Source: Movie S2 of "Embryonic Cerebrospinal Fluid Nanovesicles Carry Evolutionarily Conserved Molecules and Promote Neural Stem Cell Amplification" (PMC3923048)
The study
The authors collect cerebrospinal fluid from the brain ventricles of rodent embryos (and obtain human embryonic fluid), look for small vesicles in it, analyse their protein and microRNA content, and test them on cultured embryonic neural stem cells.

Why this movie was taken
It illustrates the nanoparticle tracking measurement. The sample is a liquid suspension in the NanoSight LM10 chamber at 21°C, according to the text cerebrospinal fluid from embryonic day 14 rats, pooled and spun at 3,000 g to remove debris. There are no cells and no fluorescent marker; the greyscale image shows laser light scattered by particles, so the size of a spot is not the particle's physical size. The software follows particle movement to estimate number and size. Single panel. The caption gives 1195 frames at 19.93 frames per second (about 60 s) and 187 nm per pixel; this file has only 248 frames of 320 by 240 pixels, so whether it is an excerpt, subsampled or rescaled is unsure. No clock or scale bar is visible in the first and last frames.

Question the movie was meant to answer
Are particles detectable in this fluid, and how do they look and move over time?

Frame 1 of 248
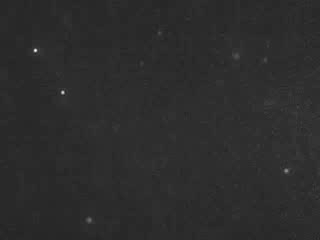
Embryonic cerebrospinal fluid bathes the apical surface of the neuroepithelium, the neural stem cell layer lining the brain ventricles. It carries proteins, lipoproteins and membrane particles. In other work, neuroepithelial cells shed vesicles into this fluid from their apical membrane, and such vesicles can carry proteins and microRNAs between cells. Here the fluid has been taken from embryonic day 14 rats and cleared of cells and large debris, so nothing is being secreted or taken up; the movie probes only what stays suspended. Water molecules should jostle each particle into Brownian motion, with smaller particles diffusing faster, and the software turns those steps into a hydrodynamic size.

At this moment the fluid already contains discrete scatterers: four distinct particles, two of them sharp and intense, plus several fainter, blurred ones, all well separated with no obvious large clumps. The blurred ones probably lie above or below the focal plane, while intensity also depends steeply on particle size and on refractive index, so the smallest vesicles may go unseen. Scattering cannot tell an exosome from a lipoprotein or protein aggregate, so vesicle identity needs other evidence. One frame cannot show motion; the next should reveal whether particles wander independently or drift together.

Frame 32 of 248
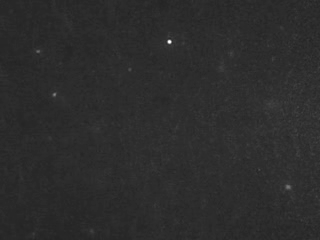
The particles in the embryonic fluid are wandering mostly independently, as expected if water molecules buffet each one separately. Of the two sharp particles seen at the start, one has barely shifted while its neighbour has moved the opposite way from the upper-central particle, and their paths include reversals. That argues against a single bulk flow carrying everything. Three of the particles did end displaced in roughly the same direction, however, so a weak or local drift may be added to the diffusion.

The particles also move in depth: the upper-central one, faint at first, becomes the most intense, the two sharp ones dim, and a blurred particle on its far side flares to a strong, haloed spot and fades again within a few frames. Each is probably crossing the thin layer in focus and lit by the laser, although a non-spherical particle could also flicker as it tumbles. Brightening therefore need not mean growth or fusion, and the count at any instant undersamples the fluid. No pair visibly joins.

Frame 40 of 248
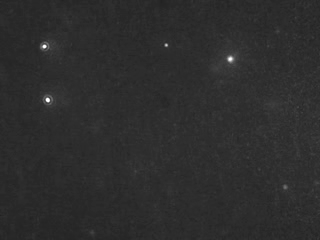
The suspended particles keep exchanging between the dim and well-detected parts of the fluid's depth. Of the neighbouring pair that had faded, the lower particle brightens abruptly and the upper one follows several frames later. A blurred particle on the far side of the upper-central one also becomes intense, while the upper-central particle dims and the one near the lower edge stays weak. This staggered, opposing pattern rules out a simple rise in laser power and fits particles diffusing separately through the lit, focused layer, although a small shared shift in depth could contribute.

The pair step in opposite directions sideways, which brings them almost into line, while the upper one rises and the lower one sinks, so the distance between them grows. This strengthens the case for Brownian motion over drift as the main cause, though several others shift slightly in a common direction. The rings around the pair are diffraction from strong scatterers, not vesicle membranes. The pair's return to brightness also supports reading the earlier dimming as movement out of focus, not loss or breakdown.

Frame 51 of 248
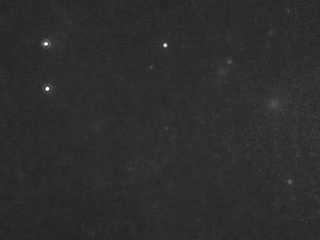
The suspended particles continue to diffuse in and out of the detectable layer. The intense particle beyond the upper-central one stays compact and bright, then drops out almost at once, leaving a diffuse glow; a weak compact spot then reappears beside that glow. Two particles at different depths probably overlapped here, so my earlier reading of one blurred particle sharpening may be too simple. A quick step in depth, with frames possibly skipped, explains the loss better than breakdown, though tumbling could contribute.

The upper-central particle jitters back almost to where it began, while the lower of the neighbouring pair moves toward its partner, mostly late in the interval. These unequal paths fit independent Brownian steps; the pair's narrowing gap need not mean attraction.

A faint, compact particle also becomes visible near the upper-central one. It may be a smaller or weaker scatterer, but its brightness cannot establish its size or show that it is a vesicle.

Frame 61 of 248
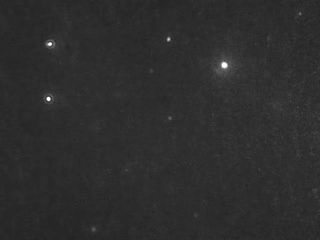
The suspended particles keep diffusing independently, and the neighbouring pair now move apart. The lower one heads steadily away, while its partner shifts mainly sideways. This reverses their earlier approach and weakens any case for attraction. The upper-central particle and a weak one below it move opposite to the lower member of the pair, so a shared current cannot explain all these paths.

Exchange in depth also continues: the lower member of the pair dims sharply, then recovers its brightness and diffraction ring, while a weak particle beyond the centre fades out and another appears near the lower edge. The largest change is the sudden return of an intense scatterer between the faint spot and the diffuse glow. A particle re-entering the lit, focused layer is the likeliest cause, with the apparent abruptness perhaps increased by repeated or skipped frames. The two sources had drawn closer in projection, but brightening alone cannot show that they fused, and overlap at different depths remains possible.

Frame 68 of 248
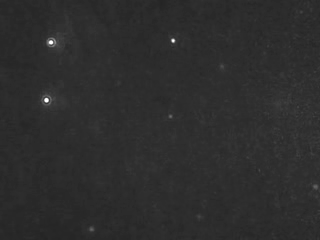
The intense scatterer beyond the upper-central particle leaves the detectable layer again: it stays steady at first, then drops steeply to a weak spot while others stay bright. Its core and wide halo fade together, so much of that halo was probably its own defocused or scattered light, and my two-particle reading is less secure. A second source remains possible. No fragments appear, and a particle diffusing out of the lit, focused depth explains the loss better than vesicle rupture.

The neighbouring pair keep widening their gap, while the upper-central particle brightens and moves away from both. The weak particle below it and the one at the lower edge take still other directions. This again fits independent Brownian steps; two successive separations need not mean repulsion.

Exchange in depth also dims the uppermost corner particle and brightens one near the far edge. About every fourth frame nearly repeats the one before it, as a frame-rate conversion would leave, so treating frames as equally spaced would distort diffusion rates and sizes derived from this file.

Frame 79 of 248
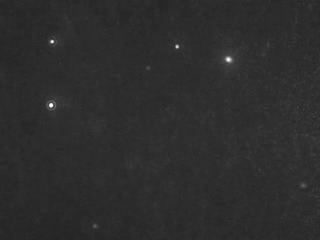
The suspended particles keep diffusing through the detectable depth, and the intense scatterer beyond the upper-central particle shows that it has a companion. The weak spot left earlier broadens, then resolves into two sources. One sharpens into a strong scatterer while its neighbour fades. This revives the two-particle reading I had called less secure. Two independent particles overlapping in projection explain it better than one vesicle splitting, since they probably sit at different depths.

The neighbouring pair move further apart in two stages. The lower particle makes one large jump, in which its partner shifts a little the same way, and later the upper one rises as it dims, recovers and dims again. At the jump, the weak central particle vanishes and a faint one appears below the upper-central particle. The picture had stood still for several frames just before, so these simultaneous changes are accumulated motion shown at once, not a burst.

Several particles share a sideways shift, so slight drift remains possible, but the far-edge particle moves against it and their other movements differ, leaving Brownian motion as the main cause.

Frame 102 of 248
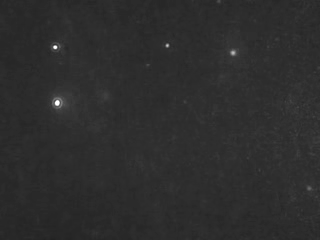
The suspended particles keep taking independent Brownian steps, and the neighbouring pair now reverse their long separation. Their gap changes little at first, then closes late: the upper one steps toward its partner, then the lower one steps back. Having approached, separated and approached again, they show no consistent attraction or repulsion. Several particles, including the pair, also share a net sideways shift, so weak drift remains possible. The upper-central particle goes the opposite way, so drift cannot explain every path.

Exchange in depth continues. The intense scatterer beyond the upper-central particle stays haloed for most of the interval, vanishes within a few frames, then returns close by, briefly regaining its halo before settling as a compact spot. Loss and recovery in nearly the same place fit a particle leaving and re-entering the lit, focused layer. The lower member of the pair ends brighter, with a wider halo. A faint central particle appears, the lower-edge particle fades near the border, and another enters at the opposite edge. These arrivals and losses probably reflect diffusion through a small observed volume rather than vesicle formation or breakdown. They also cut tracks short, and shorter tracks give less certain sizes.

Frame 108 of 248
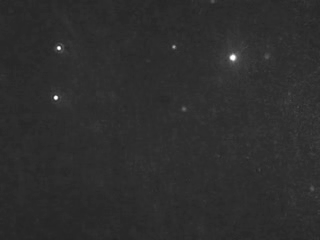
The suspended particles go on diffusing separately, and the neighbouring pair draw closer for a second interval. The lower one takes most of the steps toward its partner, which shifts mainly sideways. Their gap has already reversed several times, so this run fits chance better than attraction. The upper member and the upper-central particle share a sideways direction, but the particle at the upper edge moves the opposite way, so any drift remains small beside the random motion.

Exchange in depth is again staggered. The intense scatterer beyond the upper-central particle regains its brightness and halo late in the interval, just as the lower member of the pair loses its broad halo. The weak central particle had brightened earlier, in one step. Opposite changes rule out a uniform change in laser power, though a small common shift in depth could still contribute. A faint spot also appears beyond the intense scatterer, while the one below the upper-central particle fades; probably both are crossing the edge of the detectable layer.

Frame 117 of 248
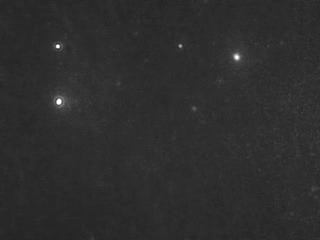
The suspended particles continue their independent Brownian motion, and the neighbouring pair separate again. The lower member moves away, mostly late in the interval, while its partner barely shifts. This undoes the recent approach and further supports chance over attraction. The intense scatterer moves toward the weak central particle's level and then reverses, as diffusion allows. Four particles share a net sideways direction, so weak drift may contribute. However, their displacements differ, and the faint particle beyond the intense scatterer moves the other way before fading out.

Exchange in depth is partly shared this time. The intense scatterer and the upper pair member dim early, the lower member and weak central particle follow, and all then recover to differing degrees, the lower one ending brightest with a broad halo. The upper-central particle stays detectable throughout, so a small common shift in depth may have added to individual diffusion. The lower particle's core sometimes looks elongated, perhaps from motion during exposure; a non-spherical particle or doublet is possible but unproven.

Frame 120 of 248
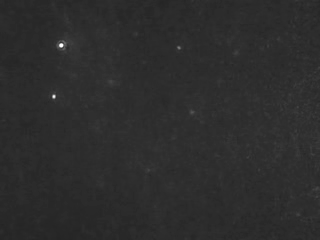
The suspended particles keep diffusing separately, and the strongest scatterers now change depth in opposite senses. The intense scatterer beyond the upper-central particle holds steady, then drops steeply to a faint smudge. The lower member of the neighbouring pair loses its halo gradually, then shrinks abruptly to a small core, while its partner brightens. These staggered, opposite changes again fit individual movement through the lit, focused layer. A common depth shift is not excluded, because particles on opposite sides of focus would respond oppositely. Fading in place, with no fragments, gives no sign of rupture.

Sideways, the pair step in opposite directions yet end slightly closer, as the lower one also climbs toward its partner's level; the weak central particle moves the other way. No single current explains these paths. Both pair members briefly look elongated, roughly along their own steps, so motion during exposure or frame blending is now likelier than a doublet.

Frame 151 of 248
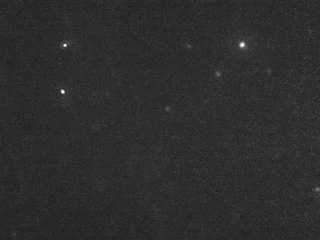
The suspended particles keep diffusing separately, and the depth exchange proves staggered. The lower member of the neighbouring pair gains intensity and a broad halo while its partner shrinks to a dim core and the intense scatterer, nearly lost, flashes back twice. The pattern then reverses over several frames, not at once: the upper member recovers first as the lower one shrinks, the upper-central particle follows, and the intense scatterer brightens only as the blurred particle beside the pair fades. A new particle also comes into view between the upper-central one and the intense scatterer, dims and returns. This order fits individual diffusion better than one common shift in depth, although a small shared component could still be present. Late in the interval the intense scatterer returns strongly as the upper-central particle dims, across a short pause in the picture that makes the change look sudden.

Sideways, the pair, the upper-central particle and the intense scatterer share a net direction, whereas the weak central particle moves further, mostly the opposite way. One uniform current cannot explain both. The pair's gap narrows and widens repeatedly, as chance would allow. The repeated returns give no sign of particle breakdown.

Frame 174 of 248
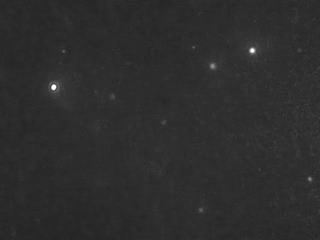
The suspended particles keep taking Brownian steps through the detectable depth, again with a partly shared component. The intense scatterer stays strong, drops abruptly to a faint smudge, then returns. The lower member of the neighbouring pair also dims and then grows intense, while a blurred particle beside it brightens and fades in the opposite sequence. A common depth shift, with particles on opposite sides of focus, could link these changes. The pair's upper member instead flares with rings early, then fades and stays mostly faint, so individual diffusion remains necessary.

Sideways, the lower pair member and the intense scatterer end displaced in opposite directions, and the weak central particle reverses its sideways course while sinking toward the lower edge. One uniform current cannot explain these paths. The pair's gap narrows persistently, but after repeated reversals this is still weak evidence for attraction.

Between the weak central particle and the intense scatterer, another particle blurs almost to nothing and later re-emerges nearby, probably the same particle refocusing. One more enters near the lower edge and persists, showing how the detected count changes without vesicle production.

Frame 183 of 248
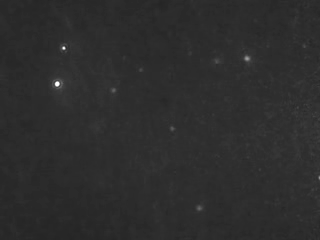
The suspended particles continue their Brownian wandering, and the neighbouring pair stop closing in: both members shift slightly but end about as far apart as before, so the earlier narrowing gains no support as attraction. The intense scatterer and the particle that had re-emerged beside it step toward each other, one sinking as the other rises, while the weak central particle moves further down. Several others share a net sideways direction, so weak drift remains possible, but the intense scatterer opposes it.

Exchange in depth is again mixed. The upper-central particle sharpens briefly, then fades almost out of detection and sinks. The intense scatterer dims in the same step, falls in stages nearly to nothing and then partly returns, while the pair's upper member gains a sharp core and diffraction ring over those frames. A common depth shift could link these changes, but the pair's lower member stays intense throughout, so individual diffusion is still needed. The lower-edge particle also fades and returns, whereas a side-edge particle drifts almost out of view, cutting its track short without any particle being destroyed.

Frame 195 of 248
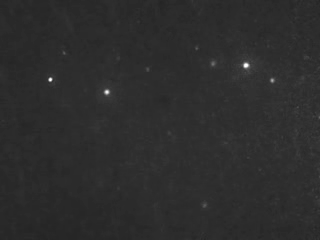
The suspended particles keep diffusing separately through the lit, focused layer. The pair's upper member stays sharp at first, drops to a faint spot, briefly recovers, then fades again, while the lower member stays intense. That contrast favours individual movement in depth, though tumbling of a non-spherical particle could add flicker. Across the field, a strong scatterer fades nearly to a smudge and then regains its core and halo late in the interval. As it returns, the particle beside the pair brightens and the pair's lower member loses its ring, so a small common depth shift remains possible.

Sideways, the pair's lower member and the particle beside it move one way, while the lower-edge particle and a weak one above centre move the other, so no uniform current explains both. The pair's gap narrows again, still within the reversals chance produces. A new scatterer appears beyond the strong one, brightens and persists, while the weak central particle nearly disappears. Such turnover refreshes the sample that tracking counts; it need not involve vesicle formation or loss.

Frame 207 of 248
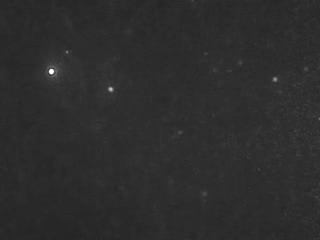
The suspended particles continue to diffuse independently, and the detected set turns over again. The strong scatterer across the field first gains a wide halo, then collapses abruptly to a weak spot in nearly the same place and fades further. A faint particle appears nearby at that moment, but diffusion into view, or unmasking as the halo vanished, is likelier than a rupture fragment, because such fading has repeatedly reversed. Its blurred neighbour brightens and then fades. Only at the end does the pair's lower member abruptly gain its diffraction ring and halo. This staggering favours individual depth changes, although skipped frames or a shared focus shift may contribute.

Sideways, the particle beside the pair approaches, then retreats beyond its starting position, while the fading scatterer moves against the net shift of several others. The lower-edge particle climbs, with little sideways movement. No uniform current explains these paths. The pair's gap narrows because its lower member rises, which remains weak evidence for attraction.

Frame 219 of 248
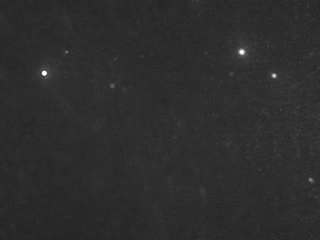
The suspended particles keep diffusing independently, and the strong scatterer that had faded across the field comes back. A blurred spot persists there, flickers, then sharpens and rises over several frames before regaining its intense core and halo in the last step. The continuous path makes it very probably the same particle re-entering the lit, focused layer, which weakens the rupture alternative further. At that last step the particle beside the pair, already fading, dims steeply and the weak central particle vanishes, while the pair's lower member loses its outer rings, so a shared depth shift may contribute. The scatterer beyond the strong one had brightened gradually, consistent with individual motion.

The pair's gap widens again, mostly because the lower member moves away while its partner nearly disappears, recovers and barely shifts sideways. That further undercuts attraction. A new particle also enters from the side edge and moves inward, as the lower-edge particle fades: turnover of the sampled volume, not evidence of vesicle production.

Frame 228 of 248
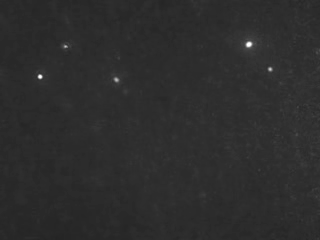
The suspended particles keep diffusing separately, and the neighbouring pair's gap widens clearly: the upper member rises while the lower one sinks and shifts away. The strong scatterer across the field and the one beyond it instead draw closer sideways. Opposite trends in two nearby pairs fit chance steps better than attraction or repulsion. Four well-detected particles rise by similar amounts, two of them steadily and two mostly late, so weak drift now seems more likely. The pair's lower member moves against it, so Brownian motion must still contribute.

Exchange in depth is staggered. The pair's lower member loses its halo early and stays compact, its upper member fades to a smudge and then sharpens into a ringed spot, and the particle beside them brightens gradually. The strong scatterer dims once and recovers, while its neighbour stays weaker. The recent entrant moves back out across the side edge, a brief visit giving the software only a short track and therefore a poorly constrained size.

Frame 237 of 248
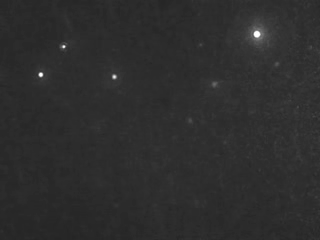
The suspended particles keep diffusing, and the weak upward component persists without being uniform. The strong scatterer across the field rises most and shifts toward the side edge with its neighbour, which also rises. The particle beside the pair and the pair's lower member rise less, and the pair's upper member slips sideways without rising. No well-detected particle clearly sinks, so a slow drift added to the Brownian steps fits better than chance steps alone, while the unlike sideways paths still need diffusion. Both recent gap trends reverse: the pair draw closer and the two scatterers across the field separate, again as chance allows.

Depth exchange is staggered. The strong scatterer gains a wide halo early, its neighbour later drops to a smudge, and a blurred particle gradually emerges between them and the centre. Only at the end do the pair's upper member and the particle beside it sharpen as the strong scatterer's halo widens, so a late shared depth shift may contribute. A particle at the side edge appears briefly and is lost, giving another short track.

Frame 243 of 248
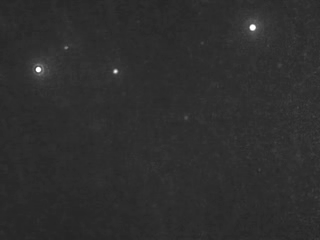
The suspended particles keep diffusing, with signs of a shared upward component. The strong scatterer and two of the three well-detected particles across the field from it rise, the scatterer almost wholly in one late step and the other two in two steps, and the weak central particle rises less. The third, the ringed uppermost of that group, sinks slightly. Sideways steps also differ among the risers, so slow drift probably adds to Brownian motion without replacing it. Repeated, nearly identical frames before the last jump make it look more sudden than it probably was.

Depth exchange is opposed within the group: the outermost particle gains rings and a wide halo in two stages, while the uppermost loses its ring and shrinks to a faint spot at the second. At that step the blurred particle that had recently emerged near the strong scatterer vanishes, and a weak spot above it returns. Individual diffusion or a small shared focus shift could explain this. No fragments appear, so nothing points to rupture.

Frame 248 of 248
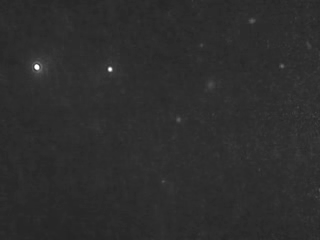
The suspended particles are still wandering and changing depth as the movie ends. The strong scatterer loses its halo, shrinks in stages and ends as a smudge, while its weak neighbour sharpens. The uppermost of the opposite group fades out, with one faint return, yet the particle beside it dims, then recovers to a bright core. These staggered, opposed changes again fit particles diffusing through the lit, focused layer. A blurred particle appears late near where one recently vanished, possibly the same one, and a faint spot that emerges toward the lower edge persists.

The strong scatterer keeps rising and two particles of the opposite group rise slightly, but the weak central particle now sinks, so any upward drift stays small beside the random steps.

Overall, this movie shows that the cleared embryonic fluid contains sparse, discrete particles in Brownian motion, with a weak upward drift toward the end and no clear fusion or rupture. Whether they are vesicles, lipoproteins or aggregates needs the separate protein and RNA evidence.

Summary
In the embryo, this fluid bathes the neural stem cells lining the ventricles and could carry vesicles and other particles between them. In the chamber no cells are acting: water molecules jostle each particle, and the software converts its steps into a size. Real times are uncertain. About a quarter of the 248 frames only repeat the one before, leaving some 186 new images, about 9 s if consecutive or about 60 s if they sample the whole recording.

Frame 1 shows four distinct particles and several faint ones. By frame 32 they wander with reversals and unlike directions. Across the movie the mean squared displacement of the best-tracked particles grows nearly in proportion to time over short intervals, and steps of different particles are uncorrelated, the marks of Brownian motion. The gap of two neighbours narrows, widens to a maximum near frame 90, narrows and recovers, closes to its minimum near frame 208 and reopens by frame 229. From frames 27 to 248 particles brighten, gain diffraction rings, fade and return, probably by crossing the lit, focused layer. Some changes look shared (frame 174), but brightness changes among the main particles are mostly uncorrelated over the movie, so shared focus shifts are at most a minor cause. From about frame 195 a weak upward drift appears, about a quarter of a typical random step; no vertical drift is measurable before that. No fusion or rupture was clear.

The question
The movie partly answers the question. It shows clearly that this sample contains detectable particles: sparse, discrete scatterers are present from frame 1 to frame 248. Strong ones are compact spots with rings and halos (frames 68 and 207); others are weak or blurred, partly because of depth. They move independently, with opposed paths at frames 32, 61 and 151, and enter or leave detection throughout.

The movie does not show what they are. Vesicles, lipoproteins and protein aggregates can all scatter light, and no blank or detergent control is shown. Uncertain scaling and timing prevent reliable sizes or concentrations. If the file is a consecutive excerpt shrunk to half size, the three longest tracks would give roughly 90, 140 and 280 nm; if it samples the whole minute, about 0.6 to 1.8 µm. The first fits cleared fluid better, but that is an inference.

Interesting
1. The brightest particle is not the slowest. The intense scatterer often has the widest halo, yet its steps are larger than those of either neighbouring-pair member. It may have a higher refractive index, which in other work is typically below 1.4 for vesicles and above it for large lipoproteins (PMC10366660), or it may sit better in the laser beam. Confidence is low, since a companion overlaps it and drift adds to its path. Density fractionation, detergent treatment and fluorescent tracking of apolipoproteins, CD63 and prominin-1 could test this; prominin-1 vesicles shed by neuroepithelial cells were reported to lack CD63 (PMC10967083), so the last two would also separate vesicle classes.

2. Mobility differs between particles. Over the same frames the lower pair member spreads about twice, and the upper-central particle about three times, as far in mean squared displacement as the upper pair member, implying diameters of roughly 1.6, 1 and 3 in relative terms whatever the scale or timing. The fluid therefore probably holds a range of sizes. Confidence is moderate: there are only three long tracks, and the upper-central one is often faint. Many drift-corrected tracks from the original recording, compared with calibration beads, would test it.

3. Whether particles stick on contact remains open. Even at the pair's closest, near frame 208, they stay several micrometres apart at either plausible scale, far beyond contact, and the overlaps across the field may be at different depths. Their approaches are therefore no evidence of attraction, and the lack of joining is little evidence that the suspension resists aggregation. Following particle size and number over hours at 37°C, at several concentrations and with or without surface proteins removed, would test whether such particles stay dispersed in the ventricle.

